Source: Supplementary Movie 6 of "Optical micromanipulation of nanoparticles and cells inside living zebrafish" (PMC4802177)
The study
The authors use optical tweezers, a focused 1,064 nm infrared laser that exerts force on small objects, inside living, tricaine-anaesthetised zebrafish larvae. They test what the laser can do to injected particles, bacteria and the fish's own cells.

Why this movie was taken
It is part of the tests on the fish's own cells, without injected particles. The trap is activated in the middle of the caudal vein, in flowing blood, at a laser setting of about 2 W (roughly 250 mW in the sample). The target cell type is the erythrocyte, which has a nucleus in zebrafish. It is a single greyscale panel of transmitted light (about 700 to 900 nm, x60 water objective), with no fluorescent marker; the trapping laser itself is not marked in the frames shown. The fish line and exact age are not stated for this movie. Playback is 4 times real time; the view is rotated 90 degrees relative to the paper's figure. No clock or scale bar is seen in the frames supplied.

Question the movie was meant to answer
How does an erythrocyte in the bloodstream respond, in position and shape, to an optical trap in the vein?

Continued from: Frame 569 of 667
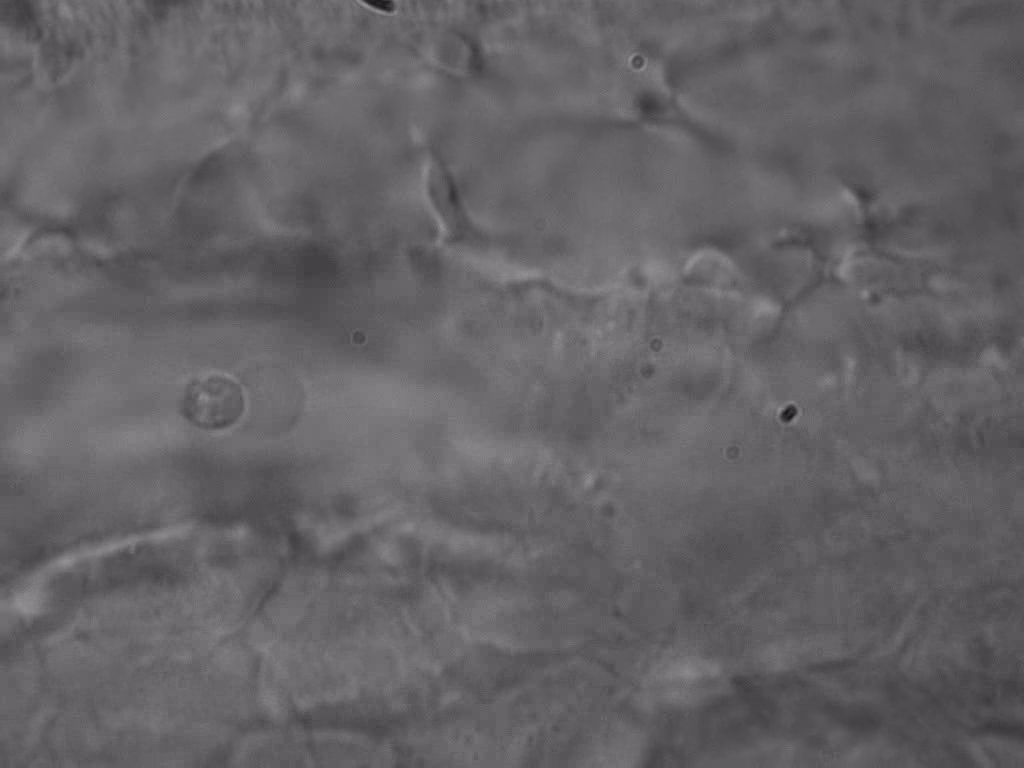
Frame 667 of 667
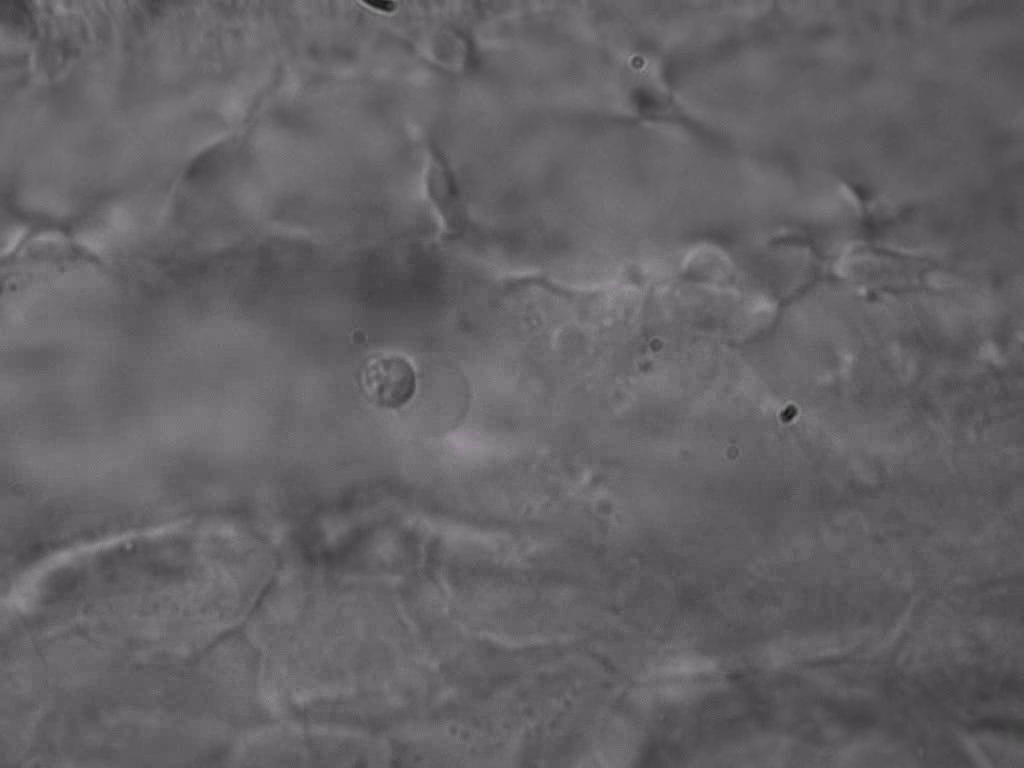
The granular cell keeps being brought back downstream along the caudal vein, now about three diameters further, while the vessel wall has scarcely moved. In the latest flow cycle it pauses, advances, then pauses again. Drag in pulsatile flow may help it forward. Uneven spacing of the recorded frames could also produce such steps, because its progress varied in a similar rhythm on the upstream journey.

The pale lobe still points downstream and has shortened from slightly more than to slightly less than one diameter beyond the granular body, while tilting toward one wall. Lower drag on a cell travelling with the current would allow such a partial recoil, but tilt or focus could contribute. The granular part stays round, with only a small turn or refocusing of its granules.

The movie ends without showing capture or release. If this is the targeted erythrocyte, the trap holds and steers it against and with the flow, and its deformation lies mostly in the soft lobe and not in the dense, nucleus-like part. Its texture still allows a leukocyte with a bleb, and without a marked laser position the trap's role remains an inference.

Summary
Heart-driven flow carried erythrocytes along the caudal vein as unresolved streaks, all in one direction. The vein wall pulsed about every ten frames throughout, so circulation continued to the end. Times are frame numbers, as no clock is shown.

One round, granular body stayed in mid-lumen until about frame 125. Between frames 11 and 31 a passing erythrocyte struck its upstream face, slid round it and left downstream. A pale, thin-edged lobe grew on its downstream side. From about frame 125 to 453 the body moved nearly seven of its own diameters upstream, against the blood. It paused until about frame 495, then returned about five diameters downstream by frame 667. The track is unbroken and the granules largely kept their pattern, so it was one cell and it did not roll.

While it was stationary the walls shifted by about 15% of its diameter with each heartbeat, but the body by less than 1%. It was therefore not riding on the endothelium. Early readings as an optical mark, a wall-attached cell or a rolling leukocyte do not survive these facts.

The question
In position, the cell was held in flow, carried against it, parked and brought back slowly. A steered optical trap explains all of this best, although the laser is unmarked.

In shape, the granular part stayed round, while the pale lobe lengthened from about two-thirds of a diameter (frames 23 to 57) to a little over one (by about frame 235). It also broadened, and had shortened to just under one diameter by the end. Taken with the granular part, the whole cell became about a quarter longer. Tilt and focus drift may contribute to these figures.

Capture and release are not visible, no undeformed starting shape was seen, and the cell type is not proven. The glow near the lobe at the end is not good evidence of trap light, since similar bright patches appear elsewhere in the blood.

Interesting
First, the granular body and lobe are probably one erythrocyte, held by its nucleus with its cytoplasm trailing. Zebrafish erythrocytes are normally flattened nucleated ellipsoids, modelled as about 10 by 7 by 3 micrometres [PMC10721208]. In frog erythrocytes the nucleus has a higher refractive index than the cytoplasm [PMC6003953], so a trap could grip it preferentially. A leukocyte with a bleb would look similar. Confidence is moderate; nuclear and membrane markers in an erythrocyte reporter line, with the laser on and off, would test this.

Second, the lobe stayed downstream whether it trailed or led, so blood drag sets its direction. Its growth could be elastic stretching, or swelling of a cell damaged by light or heat; the incomplete shortening on the return cannot separate them. Releasing the cell and watching its recovery would.

Third, the heartbeat rhythm hardly changed, suggesting that the heart was not grossly disturbed. I am confident of the rhythm, but less so that local flow was unaltered, because focus drifted. Simultaneous heart imaging and blood velocimetry before, during and after exposure would test this.

